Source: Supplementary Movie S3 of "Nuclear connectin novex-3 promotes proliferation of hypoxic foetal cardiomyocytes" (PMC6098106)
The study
The authors study novex-3, a short splice variant of the giant muscle protein connectin (titin), in mouse foetal heart muscle cells (cardiomyocytes). They ask where it sits in the cell, how oxygen level affects it, and whether it has a role in cell proliferation.

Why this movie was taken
It follows a tagged piece of novex-3 in living cultured foetal mouse cardiomyocytes (embryonic day 16, according to the matching figure) through time. The cells were made to express two proteins by baculovirus: novex-3-Nterm-GFP (green), the N-terminal fragment encoded by connectin exons 1 to 6, and sarcomeric α-actinin-mCherry (red), which marks cardiomyocytes. Both colours are overlaid on a bright-field image (grey); green and red together look yellow. Movies S1 and S2 show the GFP channel alone and the two colours without bright-field. Single panel, widefield fluorescence microscope, one frame every 28 min. The printed clock is hours:minutes, from 0:00 to 40:36. Scale bar 50 µm. The black arrow was added by the authors. The oxygen level for this recording is not stated.

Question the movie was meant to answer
Where in the cell is the novex-3 fragment, and does its distribution change over the cell cycle?

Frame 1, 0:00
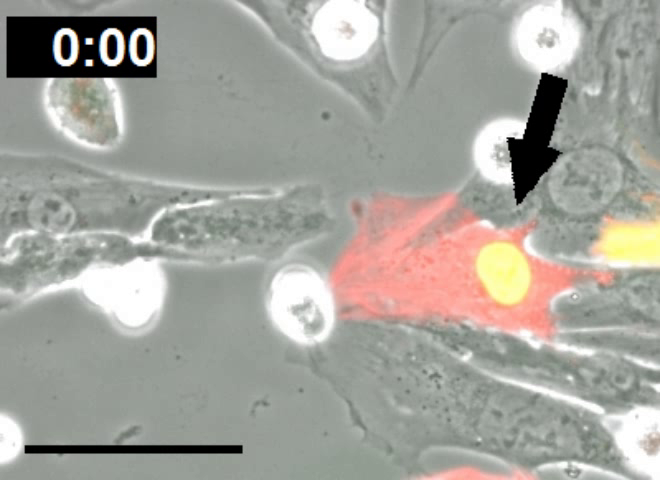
This is a foetal mouse heart muscle cell, from a stage when cardiomyocytes contract yet many can still divide. Connectin (titin) normally anchors at the Z-disc, where α-actinin cross-links actin, and its full-length form spans half the sarcomere. Novex-3 keeps the Z-disc end but is too short to reach the M-band. The experiment asks where its N-terminal piece resides, and whether that changes when a cell cycles: mitosis dismantles the nuclear envelope and, in other cardiomyocyte studies, the myofibrils as well.

The arrowed cell is now in interphase, spread flat and adherent with one smooth, oval nucleus. The novex-3 fragment is concentrated in that nucleus, with little visible in the cytoplasm, so it is not mainly decorating the contractile apparatus. α-Actinin-mCherry fills the cell body and gathers into coarse bundles toward the broad end, probably stress-fibre-like precursors. Around the nucleus and along the narrow end it forms rows of evenly spaced dots, faint under the bright-field layer but clear in the fluorescence-only version, probably Z-bodies or young Z-discs. The overlap at the nucleus need not mean binding, because widefield also collects α-actinin above and below it. Such a sharp nuclear pool suggests import or retention, though an overexpressed fragment may not behave like whole novex-3. Unlabelled neighbours are either non-muscle cells or cardiomyocytes that were not transduced.

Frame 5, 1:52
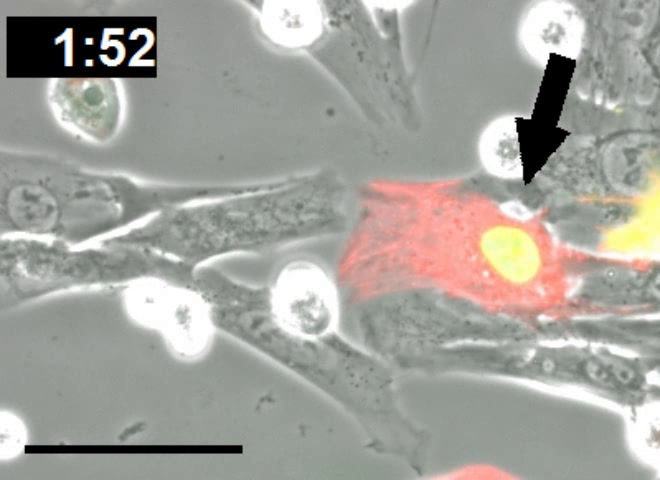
The cardiomyocyte is still in interphase, and the novex-3 fragment stays in its nucleus. Over nearly two hours the nucleus keeps a smooth oval outline, only tilting a little, and no GFP spreads visibly into the cytoplasm, so retention is stable while the cell body changes shape around it. From 0:56 the nuclear overlay becomes patchy because mCherry thins in spots over the nucleus while GFP stays even, although GFP is bright enough to hide small differences. The patches therefore report less α-actinin above and below the nucleus, not chromosome condensation.

The α-actinin cytoskeleton behaves differently at the two ends. At the broad end the thick oblique bundle fades into finer fibres, others line the upper margin and the lower corner draws in; such quick turnover favours stress-fibre-like or premyofibril bundles, probably remodelled as adhesions and tension shift. Around the nucleus and in the narrow end, rows of evenly spaced α-actinin dots persist, as expected of young sarcomeres. The unlabelled cell below contracts, then re-extends past the broad end, migrating much as a cardiac fibroblast would, though its identity is unmarked.

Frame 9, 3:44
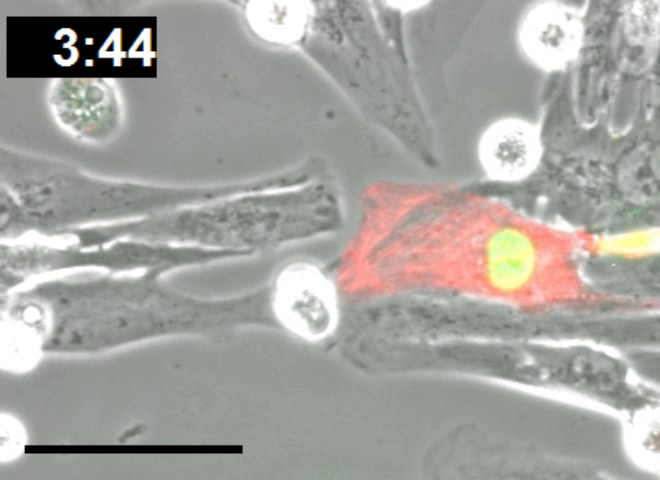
The cardiomyocyte remains in interphase, with the novex-3 fragment still held in an intact nucleus. Over these two hours the nucleus turns more upright but keeps its smooth outline, and the cell stays spread with no rounding, so nothing yet points to mitotic entry. A band crosses the nucleus by 3:44, but the patchy overlay keeps changing, so I would not assign it to a chromatin structure.

The α-actinin network coarsens again: by 3:44 oblique bundles at the broad end are separated by poorly labelled gaps, and the free edge between its two corners is concave. Those corners are probably adhesions under actomyosin tension, consistent with the rapid turnover seen earlier.

The labelled neighbour beside the narrow end draws back to a thin process where both reporters overlap. GFP may therefore not be strictly nuclear in every cell, although strong expression or cell thickness could explain this. An unlabelled migratory cell thins its long process by 2:20, then withdraws it by 3:16 as it repolarises.

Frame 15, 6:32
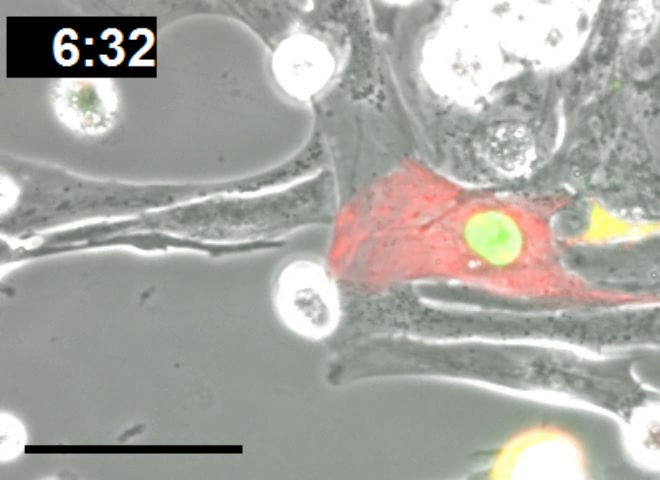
The cardiomyocyte stays in interphase and still retains the novex-3 fragment in its nucleus. The nucleus tilts again but remains smooth and oval, and GFP increasingly outweighs mCherry there from about 5:08. This mainly reflects dimming mCherry: it falls across the whole cell body over these hours while nuclear GFP shows no visible rise, so the change is no evidence that more fragment accumulates. Reporter bleaching or less α-actinin-mCherry would look the same. The earlier band gives way to a small, changing patch, supporting the decision not to read it as chromatin condensing.

α-Actinin bundles are prominent through 5:08, then become finer and more diffuse by 6:32, as the broad end changes from a two-cornered, concave edge to a bulging one with a single upper apex. In the lower narrow end, by contrast, evenly spaced bands line up along the process. The cell is probably redistributing adhesions and tension, not rounding for division. An unlabelled cell extends down to its upper edge by 4:12 and broadens against it, so contact may contribute.

Another flat, unlabelled cell withdraws abruptly: its edge is scalloped at 5:36, and only a thin tether remains at 6:04, as expected when a migrating cell releases its rear adhesions.

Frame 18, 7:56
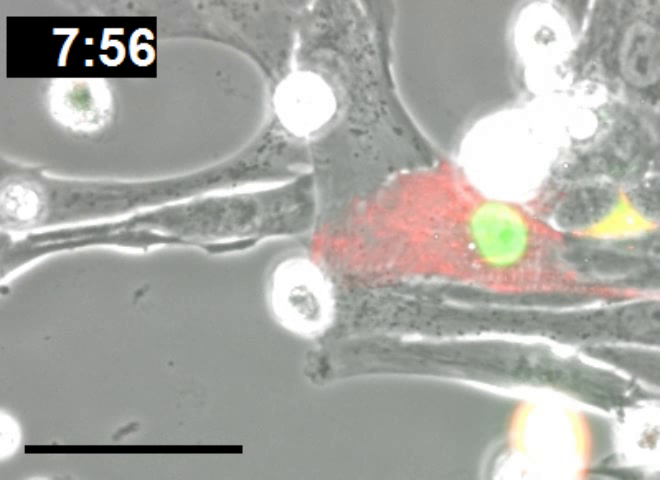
The cardiomyocyte remains in interphase, with the novex-3 fragment held in a smooth oval nucleus and no visible spill into the cytoplasm. Its α-actinin is reorganising: the broad end loses its coarse bundles and turns mottled, while fine, regular cross-bands about 2 µm apart become clear in the cytoplasm below the nucleus, strongest at 7:28 and 7:56. These are probably Z-discs of aligned myofibrils, in line with the rows of dots seen there earlier: this cell contains sarcomeres alongside a labile network at the broad end. GFP shows no matching bands even without the bright-field layer, although a pool much fainter than the nuclear one could go undetected.

The unlabelled cells above lose their hold abruptly between 7:00 and 7:28, baring substrate as a rounded, phase-bright mass is drawn against the cardiomyocyte's upper edge. Contraction of the attached sheet probably pulled it there. The cardiomyocyte's apex shifts toward the mass and its outline slopes, yet it stays spread, so this is remodelling rather than mitotic rounding.

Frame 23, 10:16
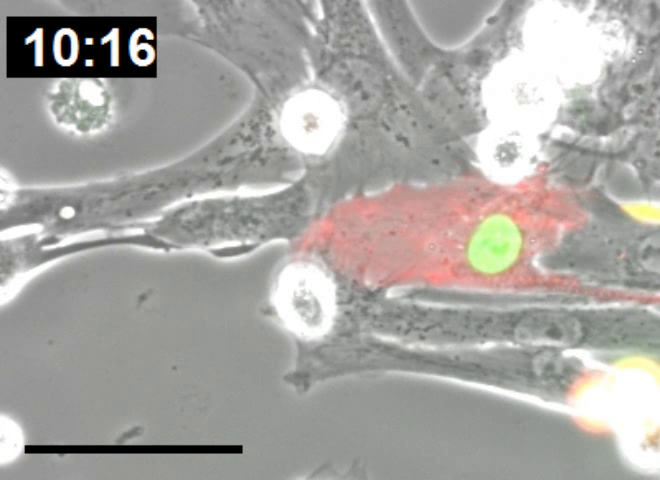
The cardiomyocyte is still in interphase and keeps the novex-3 fragment in a smooth oval nucleus, which only tilts. One or two small inner patches now recur from frame to frame. They are dark in the bright-field image, and GFP is no stronger there, so the deeper overlay comes from phase-dark structures, most likely nucleoli, and not from enrichment of the fragment or condensing chromatin.

The cell is changing its attachments. Its upper apex beside the rounded cells flattens after 8:52, and from 9:20 an α-actinin-containing lobe spreads past the nucleus, away from the broad end. Meanwhile α-actinin thins in the broad end's centre but stays stronger at the margins. Cross-bands persist in the lower process and run into the new lobe, so some sarcomeres survive while the rest of the network remodels.

Unlabelled cells re-cover much of the bared substrate above, probably restoring support there. The double-labelled neighbour narrows from a triangle to a spindle and moves away; its reporters still overlap, so it offers no clear test of nuclear localisation.

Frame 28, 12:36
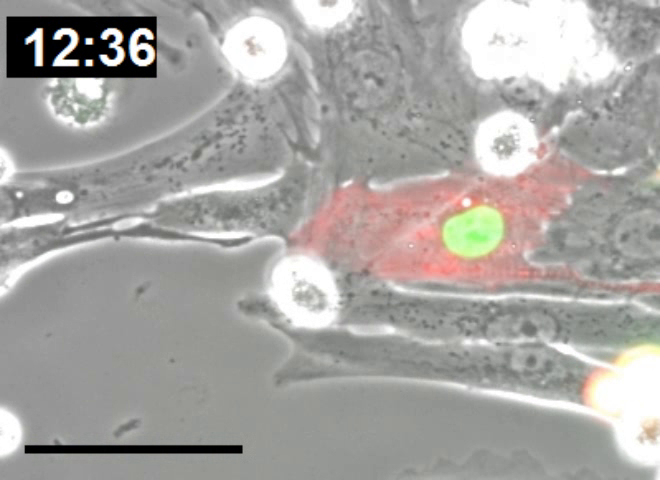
The cardiomyocyte is still in interphase, and the novex-3 fragment stays confined to a smooth nucleus with no visible leak into the cytoplasm. The nucleus turns stepwise from upright to lying more along the cell and shifts slightly toward the broad end, probably as the cytoskeleton around it redistributes tension. Its phase-dark inner patches persist in changing form, still fitting nucleoli better than condensing chromatin.

The α-actinin lobe beyond the nucleus draws out toward the rounded cell above, while the broad end tapers and its upper edge becomes concave between attachments, as expected of a spread cell pulling on a few anchored corners. Cross-bands remain clear in the lower process and beneath the nucleus, especially from 11:12, strengthening the case for sarcomeres that survive the surrounding remodelling.

Beyond the broad end, a rounded unlabelled cell moves steadily away without spreading, trailing dark strands from 11:12. It may be riding on migrating cells beneath it; rounding alone does not show that it is dividing.

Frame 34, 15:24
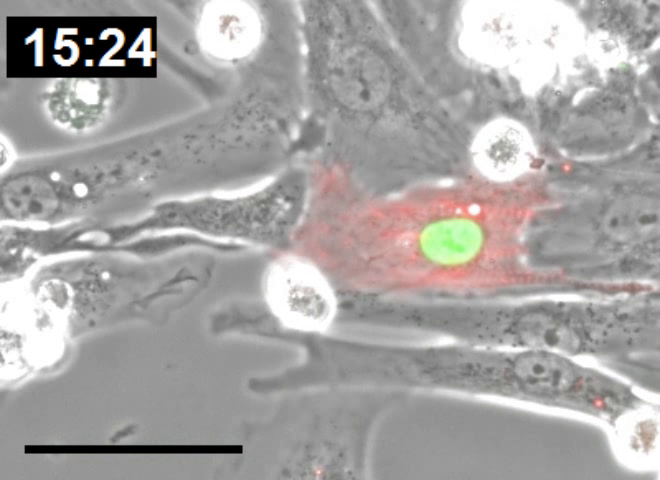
The cardiomyocyte is still in interphase and shifting its weight toward its broad end. The nucleus moves steadily that way and comes to lie along the cell, yet keeps its smooth oval outline and its novex-3 fragment, so retention survives repositioning. The α-actinin lobe beside the rounded cell withdraws, leaving spiky anchor points and a small mCherry-positive speck, probably torn-off material from a released adhesion. From about 14:28 a new α-actinin-containing protrusion grows from the upper corner of the broad end. Cross-bands persist in the lower process, so some sarcomeres are retained during this shift.

The rounded double-labelled cell leaves view between 13:32 and 14:56. From 14:00, mCherry specks appear in or on the elongated cell beside it, perhaps debris that was engulfed or stuck to its surface; they are not evidence that this is a cardiomyocyte. Thin unlabelled cells also spread onto bare substrate, one arriving within a single frame interval by 15:24 beside a rounded clump.

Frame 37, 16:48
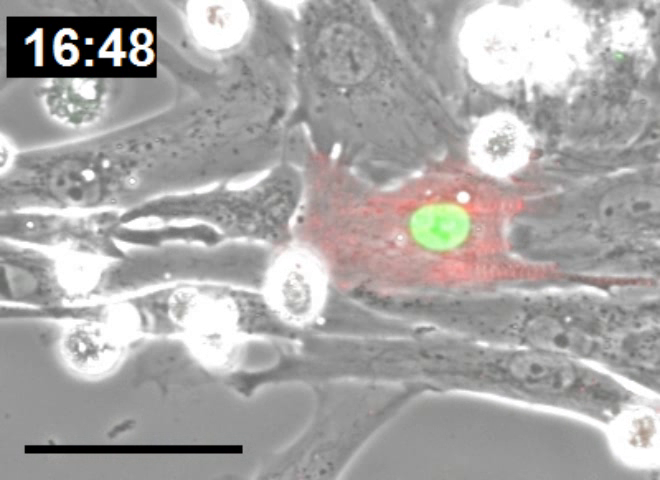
The cardiomyocyte remains in interphase, and its smooth oval nucleus keeps the novex-3 fragment while edging a little further toward the broad end. The inner patches persist without condensing or breaking up, so there is still no sign of mitotic entry.

The cell is consolidating its new attachments. The α-actinin-containing upper corner broadens and ends in short spikes, while the edges on either side of the cell bow inward, as expected where tension is carried between anchored corners. At the trailing side the spiky anchors shorten, but cross-bands in the lower process are especially clear by 16:48, so sarcomeres there persist as the cell shifts.

The thin unlabelled cell that recently arrived shows ruffle-like folds at 15:24 and 15:52, then by 16:20 is a taut, elongated sheet reaching the rounded cell at the broad end. Rounded cells from the clump travel with it and separate into smaller groups, supporting the idea that poorly attached cells ride on migrating ones. Their rounding alone does not indicate division.

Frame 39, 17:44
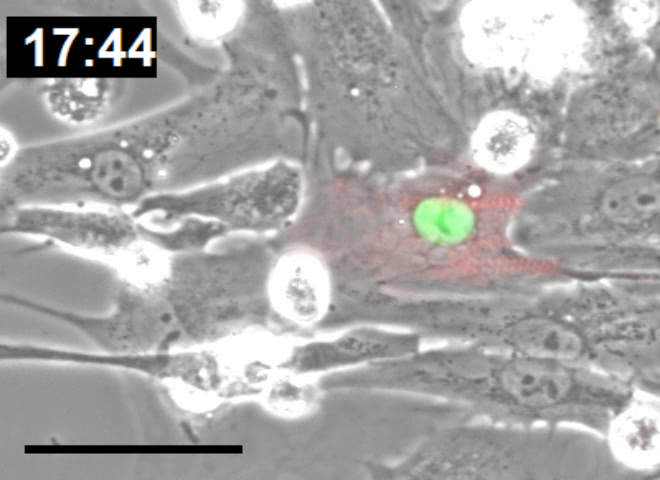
The cardiomyocyte is still in interphase, and the novex-3 fragment stays in a smooth, intact nucleus. The inner patch sharpens into a cleft-like mark by 17:44, where GFP is partly reduced, but it has changed form repeatedly and the outline is not breaking up, so a phase-dark nucleolus or fold remains likelier than condensing chromatin.

The broad end is giving up some of its recent anchorage: its spiky upper corner draws back and the margin flattens. Both reporters dim throughout the cell between 17:16 and 17:44, so the fainter α-actinin at the broad end need not mean local loss; what remains there is scattered dots without regular bands. Cross-bands blur at 17:16 because the whole labelled cell goes out of focus, then are sharp at 17:44 both in the lower process and in a strand above and beyond the nucleus. Sarcomeres thus flank the nucleus while the rest of the network turns over, with no sign of the myofibril disassembly described in dividing cardiomyocytes.

Unlabelled cells fill the gap near the broad end with thin, granular cytoplasm. Below them, the rounded passengers are gathered into a compact cluster by 17:44 on a cell trailing a long, thin process, consistent with contraction of the migrating cell carrying them.

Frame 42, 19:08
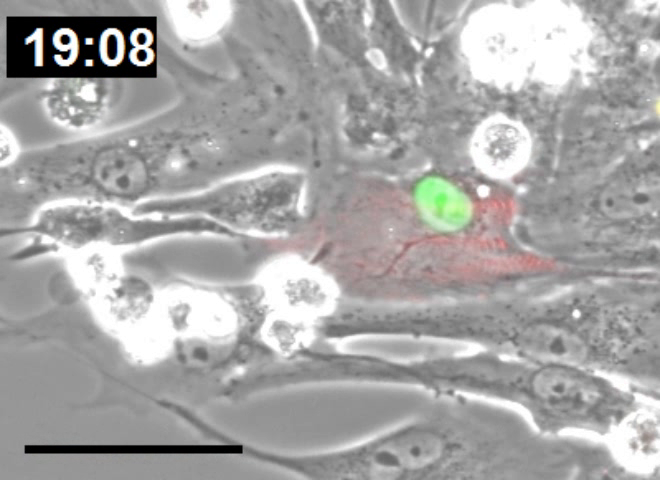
The cardiomyocyte is still in interphase, keeping the novex-3 fragment in an intact nucleus that tilts from lying along the cell to oblique and, by 19:08, sits close to the upper margin. Inside it, the cleft-like mark gives way to a compact, rounded patch, which supports a nucleolus over a fixed fold or condensing chromatin.

Sarcomeres remain despite this movement: cross-bands sharpen in the lower process and in the strand beyond the nucleus. A dark branching line appears below the nucleus from 18:40, with α-actinin alongside it, perhaps a crease under tension or a thin process from another cell. The broad end extends a faintly labelled tip toward its elongated neighbour.

That tip meets newly bared substrate, where thin unlabelled cytoplasm pulls back by 18:12. Above the cell, rounded gaps open at 18:12 and close by 18:40, suggesting brief contraction and respreading. The rounded cluster splits, some joining the rounded cell at the broad end; nucleoli of a flat cell now visible beside the others strengthen the idea that migrating cells carry them.

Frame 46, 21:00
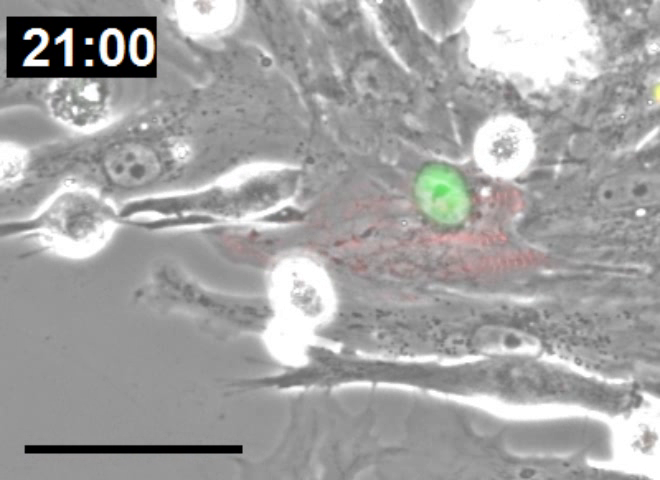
The cardiomyocyte is still in interphase, keeping the novex-3 fragment in an intact, smooth-edged nucleus. The nucleus turns upright and looks slightly rounder by 21:00, but the cell stays spread and the inner patches are not condensing, so this probably reflects changing tension rather than mitotic entry. Nuclear GFP dims by about a fifth over these two hours without any rise in the cytoplasm; α-actinin-mCherry dims too, so this need not be export or loss of the fragment.

The broad end pushes its α-actinin-containing tip along the vacated substrate beneath its elongated neighbour. Behind that tip the diffuse α-actinin thins into patchy streaks, while cross-bands stay crisp in the lower process and beside the nucleus by 21:00. The sarcomeres there again outlast the surrounding network.

The unlabelled carrier cell stretches taut at 19:36 and is reduced to a thin tether by 20:04, with rounded cells bunched at one end. By 20:32 the tether and several rounded cells are gone, consistent with rear release and loss of weakly attached passengers. A neighbouring cell then advances a granular lamella into the space. At the far end of the elongated neighbour, another cell body rounds up by 20:32 but keeps thin processes; contraction or mitotic rounding could explain it.

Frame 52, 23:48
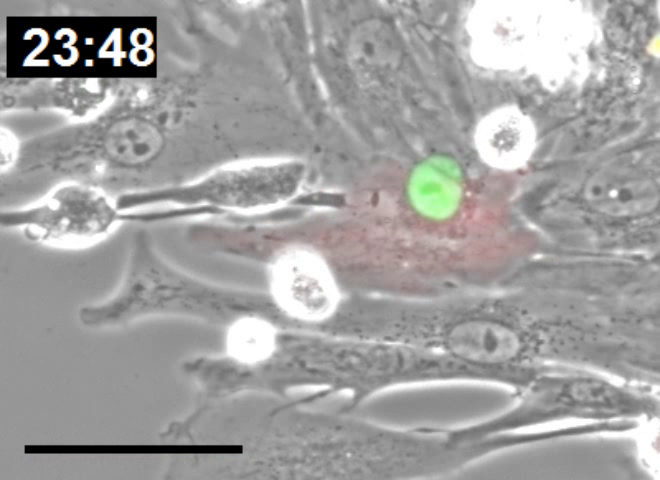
The cardiomyocyte is still in interphase with the novex-3 fragment in an intact nucleus, and its sarcomeres are still there. Without the bright-field layer, cross-bands stay clear at 22:52 and 23:20 in the lower process and in a strand beyond the nucleus. At 23:48 they merge into an even haze, but every labelled edge in the cell softens together while a rounded cell lying higher sharpens, as at 21:28, so focus explains this better than disassembly.

The nucleus becomes rounder and its GFP more even around a central patch, probably a nucleolus. An oblique line crosses it from 21:56 as a dark stripe in GFP, without splitting it. An α-actinin strand lines up with the stripe on either side of the nucleus and is banded beyond it, so a myofibril pressing into or lying over the nucleus is a likely cause. The cell is not rounding: its tip keeps advancing beneath the elongated neighbour.

Below, an unlabelled cell contracts into branched strands at 21:28 and respreads by 22:24. The cell body that rounded at 20:32 has not divided three hours later, which favours contraction over mitosis. A rounded cell seen on the cardiomyocyte only at 21:56 was probably drifting past.

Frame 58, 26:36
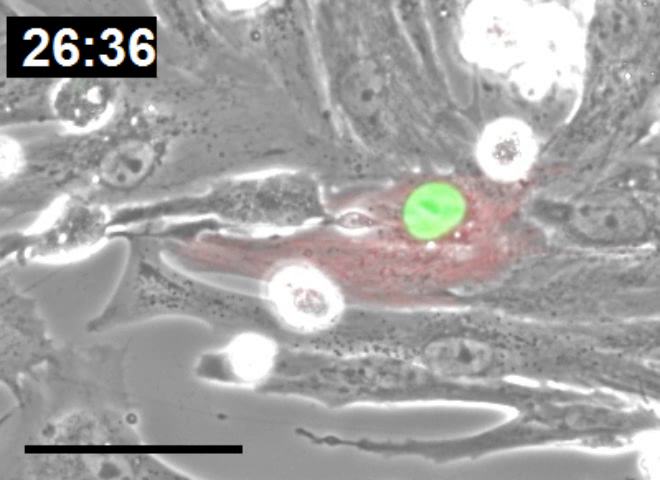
The cardiomyocyte is still in interphase, and the novex-3 fragment remains in an intact nucleus while its myofibrils are kept and rearranged. Cross-bands are clear again from 24:16 to 25:12 in the lower process and in the strand beyond the nucleus, blur with the rest of the cell at 26:08, and return at 26:36, when further banded rows lie around the nucleus among longitudinal bundles. The even haze at 23:48 was therefore a focus effect; these sarcomeres have realigned, not disassembled.

The nucleus tilts and shifts away from the upper margin. The oblique line slides to its edge and disappears by 25:40, as expected if an overlying myofibril slipped off it. The central patch persists as a phase-dark spot with slightly less GFP, fitting a nucleolus that holds less of the fragment. Nuclear GFP also regains its earlier brightness. The cell stays spread, without mitotic rounding.

Below, a large, flat unlabelled cell crosses the bare substrate with its nucleus, then clears it by 26:08 as its rear withdraws. The neighbour's cell body that rounded at 20:32 flattens without visibly dividing, further supporting contraction.

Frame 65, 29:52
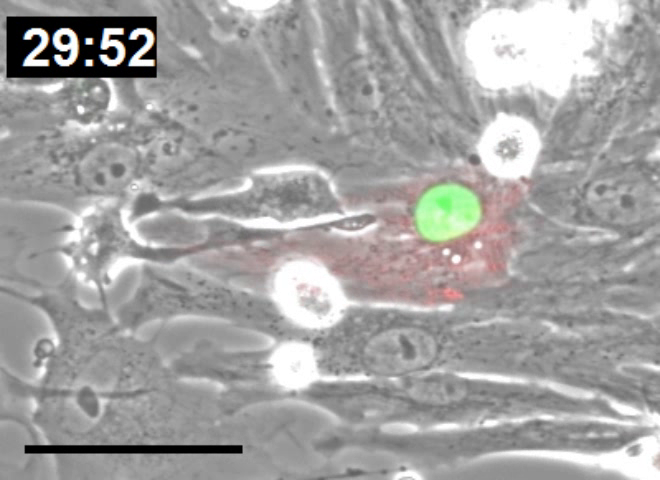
The cardiomyocyte remains in interphase, with the novex-3 fragment in an intact nucleus that enlarges: its projected area rises from about 145 µm² at 26:36 to nearly 160 µm² at 29:52, with little change in roundness. Small inner patches persist without visible chromatin condensation. Growth before division would do this, but so would flattening.

The cell is redistributing its attachments while keeping a striated cytoskeleton. Its α-actinin-containing tip reaches toward the rounded neighbour by 28:56, but by 29:52 it has thinned and a clear oval gap has opened beside it. At the opposite end the spiky margin becomes blunt. Between 28:28 and 29:24 the labelled cell is out of focus, but by 29:52 regular cross-bands about 2 µm apart surround the nucleus and fill the blunt end. Sarcomeres there are now more extensive than earlier, which argues against disassembly at this stage. An intense α-actinin clump at the lower edge by 29:52 may be bunched fibres.

The neighbour rounds again at 27:04, then loses its bright halo by 29:52 without visibly dividing, again favouring contraction. Below, unlabelled cells close most of the bare substrate by 29:52.

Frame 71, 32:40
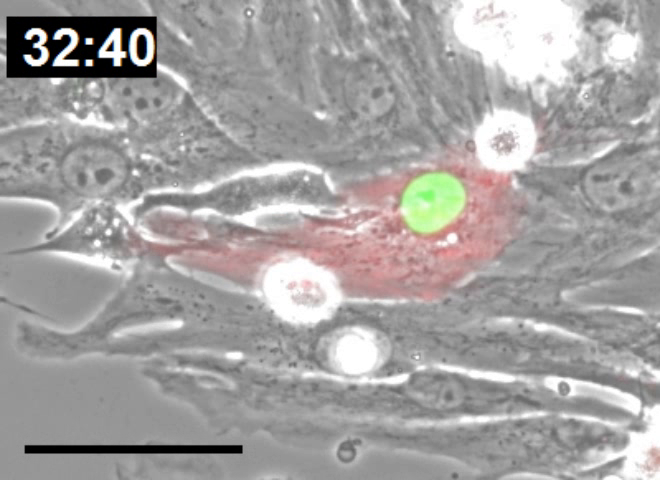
The cardiomyocyte is still in interphase, with the novex-3 fragment confined to an intact, fairly round nucleus that shifts slightly toward the upper margin. Its inner patches remain, without visible chromatin condensation.

The cell keeps its sarcomeres. Cross-bands are crisp around the nucleus and through the blunt end at 30:20, weaker but present at 31:16, lost in an even haze at 31:44 and 32:12, then visible again at 32:40. As the whole labelled cell blurs at once, the haze is out-of-focus light and not α-actinin released from bundles. The overall mCherry signal does rise by about a third, from more reporter or a thicker cell. The intense clump at the lower edge persists to 31:16 and has largely dispersed by 32:40, while the tip re-broadens beneath the elongated neighbour. The cell is not rounding.

The large unlabelled cell below withdraws by 30:48, reopening bare substrate. A small rounded cell slides along another flat cell and sits over its nucleus by 32:40, while the neighbour that had rounded respreads into a spindle, undivided, supporting contraction over mitosis.

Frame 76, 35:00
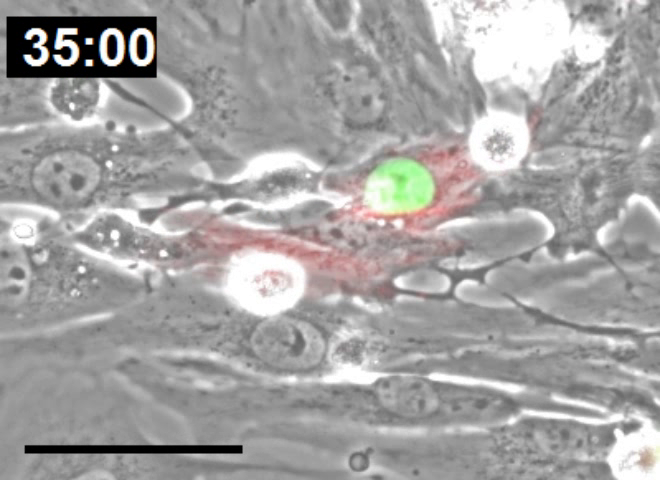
The cardiomyocyte abruptly loses ground at its blunt end, while the novex-3 fragment stays in an intact nucleus. Its α-actinin draws into longitudinal rows by 33:36-34:32, cross-banded around the nucleus and in the blunt end. Then, within the single interval to 35:00, the margin pulls in, bright-edged gaps open, and thin branching strands remain, as when a contracting cell tears free but keeps some adhesions. α-Actinin now gathers around the nucleus and in a lower strip, separated by poorly labelled granular cytoplasm, either the cell's own thinned centre or another cell overlapping it. Cross-bands stay sharp around the nucleus at 35:00, so the cell retracts with its sarcomeres intact.

The nucleus shifts about 7 µm toward the broad end. Its less intense inner patch, where GFP is reduced, stands out as a nucleolus would, still without visible chromatin condensation. Retraction can precede mitotic rounding, but adjacent unlabelled cytoplasm withdraws too, so loss of shared tension or support is as likely.

Below, the small rounded cell slides off the flat cell's nucleus by 33:36, confirming that it was only resting there. Unlabelled cells also spread over most of the bare substrate.

